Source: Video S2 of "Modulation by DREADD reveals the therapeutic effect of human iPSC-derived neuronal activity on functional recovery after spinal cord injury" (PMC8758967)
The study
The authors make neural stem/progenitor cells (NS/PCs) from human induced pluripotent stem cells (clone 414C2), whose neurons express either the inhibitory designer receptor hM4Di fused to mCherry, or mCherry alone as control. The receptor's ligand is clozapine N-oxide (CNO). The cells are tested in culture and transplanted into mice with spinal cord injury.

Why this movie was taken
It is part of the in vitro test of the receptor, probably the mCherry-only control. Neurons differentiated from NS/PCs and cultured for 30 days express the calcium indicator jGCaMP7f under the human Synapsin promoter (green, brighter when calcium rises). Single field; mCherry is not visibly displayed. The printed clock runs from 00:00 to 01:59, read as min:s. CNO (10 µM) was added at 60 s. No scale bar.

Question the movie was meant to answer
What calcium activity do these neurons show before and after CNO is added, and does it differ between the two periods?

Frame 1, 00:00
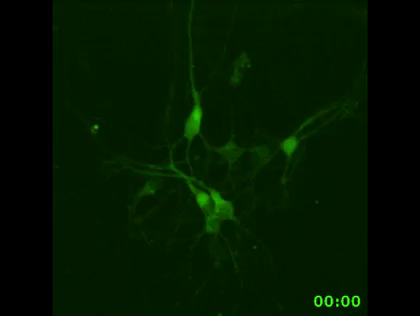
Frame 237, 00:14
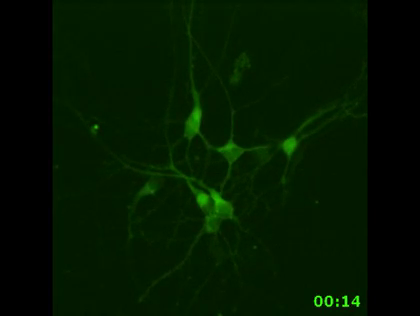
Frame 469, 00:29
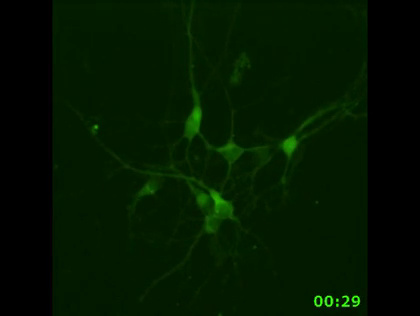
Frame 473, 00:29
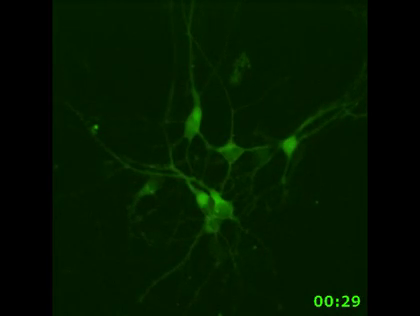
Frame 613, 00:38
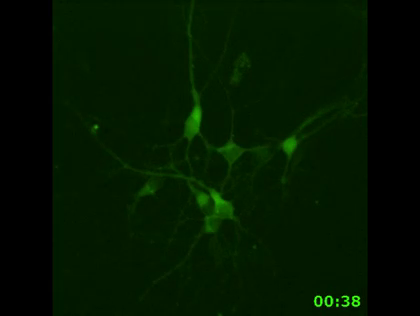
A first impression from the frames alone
One neuron changes from near-continuous small rises to silence, then to separate bursts, then to frequent firing above its starting level. Seen: before CNO the soma stays bright with small rises. After about 63 s it drains, bursts near 81 and 96 s with low calcium between, then bursts near 105 and 109 s without fully draining. It ends with small rises about every 2 s on a signal above baseline. Inference: much of its 'resting' brightness is active calcium, and it can fire in more than one mode. Recovery of intrinsic pacemaking, returning excitatory input, or rebound after hyperpolarisation could each do this. A bursts-per-minute count would miss the change, because baseline firing hardly modulates the signal while the later bursts look large.

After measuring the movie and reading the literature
Neuron falls silent, then restarts in bursts
In a control dish of human neurons without the drug receptor, one almost continuously active neuron fell silent for about 18 seconds after the drug solution was added, restarted with large separate bursts and ended brighter than before; why is untested, because no addition without drug was filmed.

What is missing comes first. No movie shows solution added without CNO, and there is no voltage recording or synaptic block, so neither cause nor mechanism can be tested here. The observation concerns one neuron, one of five measured in this movie, after one addition.

That observation holds. The round, bright neuron on the right never rests in the first minute: its soma stays 67-95 units above local background with small rises. Its process follows (r = 0.91), debris does not. Single small rises are near noise: brightness-scaled debris gives nearly as many, and 8 of 15 are matched in the process, still more than chance (p = 0.005). From 62.5 s it decays to 46 and is silent for 17.8 s, against a longest earlier gap of about 7 s, while debris and a bright spot keep over 90% of their signal. It bursts from 80 and 95 s, draining between; from 105 s bursts pile up to 108, above its earlier maximum of 95.

Much of the resting brightness was therefore summed calcium activity. Estimated drive goes from 5-7 to zero and ends at 12.5, 1.5 times the best earlier window. Two late rises from an already bright level are twice the largest of nine earlier ones (p = 0.018, chosen after seeing the data), so a drained indicator is not the whole story.

Do others do it? Partly. Measured from the addition, 2 of 5 cells are silent longer than ever before; measured from their last event, 4 of 5, but two of those silences began before the addition. The top neuron does not stop. Two of 5 end above their earlier maximum, 3 do not. In the hM4Di movie 13 of 14 cells pause, as the receptor predicts, and none repeats the sequence. A disturbance from adding solution is the likeliest trigger of this neuron's pause (about 75%); the published MEA control shows no pause, which speaks against a general effect. The overshoot may be chance: cells in the other movie change mode unprompted, and this one was already declining.

Fig S2B shows this field, confirming the mCherry control, but plots two other cells, with an unremarked gap and mostly flat baselines. The text gives event counts only. An approximate copy of the event rule scores this neuron 1 before and 6 after, so the warning about counting holds in principle, not for the authors' own pipeline.

Tonic-burst switching, tonic firing within baseline calcium signal and disturbance by medium exchange are known. What is left is a modest case and a caution for one-minute assays.

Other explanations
(a) Focus, bleaching, background: debris and spot keep 0.96 and 0.93 while the right soma falls to 0.70; bleaching cannot make the end brighter; about 3% for the whole sequence. But falling below the earlier minimum is not by itself evidence: 5 of 5 and 14 of 14 cells do, bleaching included.
(b) Indicator nonlinearity or a drained start inflating later events: likely contributes to the 34-46 bursts; the matched-level comparison (2 vs 9 events, p = 0.018, post hoc) argues against it as the whole; 10-15%.
(c) Spontaneous mode wandering: mmc2 cells change mode before addition (c260 quiet, then active at about 28 s); the right soma was already declining at 40-60 s (drive 7.3 to 5.1); 3 of 5 cells show no overshoot. For the overshoot about 45%; for the pause about 15-20%.
(d) CNO or a clozapine-like action without receptor: about 15%. MEA mCherry wells show no pause in Fig 1F, which speaks against a drug effect, and equally against a general addition-induced pause, though handling and time scale differ.
(e) Returning synaptic drive: before addition, right-soma onsets coincide with round, diamond and left events no more than shuffled (p = 0.20, 0.27, 0.47); near 112-113 s four cells rise together, not tested. Open.
(f) Intrinsic tonic/burst bistability: fits the order; untested. Open.
(g) The blob arriving at 61 s (x 212-232, y 235-252) touching cells: over 80 px away from this soma; unlikely.

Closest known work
Nearest, opened: PMC4584246, zebrafish Purkinje neurons tonic when depolarised, bursting when hyperpolarised, toggling spontaneously (3 of 8, 4 of 11 cells). Same: one neuron moving between tonic and burst modes. Different: other cell and species, voltage recorded, no solution addition. Others opened: PMC8177503, tonic dopamine-neuron firing and pauses inferred from GCaMP: same point that tonic firing sits in the baseline level. PMC13731081, medium exchange transiently perturbs firing of human iPSC networks, sometimes for over six hours: same idea of handling disturbance, other time scale and method. PMC7198714, spinal cultures keep intrinsic firing at about 30% of electrodes without AMPA input. PMC9887032, diverse firing of hiPSC neurons. PMC11489827, hM4Di with vehicle and wild-type controls, the kind missing here. PMC5572406 (opened), Purkinje pauses of about 90 ms; not comparable. Abstract only: PMC3591289, PMC3140973, model neurons with coexisting silence, spiking and bursting. Left as new: only the order and one-minute time course in one human iPSC-derived neuron.

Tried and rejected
Whole-field artefact (local background, debris, spot, drift, keyframes): rejected. Field-wide pause as a firm claim: narrowed, 2 of 5 cells by the strict count, 4 of 5 from last event. 'Drive doubles': narrowed, about 2-fold over the mean but 1.5-fold over the best earlier window. Exact count of small early rises: not kept, since scaled debris gives 11-12 and scaled spot 6. Single early rhythm: spectrum has several peaks (3.5, 3.0, 6.0 s), not claimed. Entrainment by neighbours: not above shuffle. Debris-based bleach correction enlarges the late excess (18-19 vs 5-7) but debris need not bleach like the soma, so not used. An approximate version of the authors' event rule gives 1 event before 60 s and 6 after, but without their demixing and manual annotation, and with SD taken over a trace that the late bursts inflate. Ten literature searches found no paper on this sequence; that is not proof of absence.

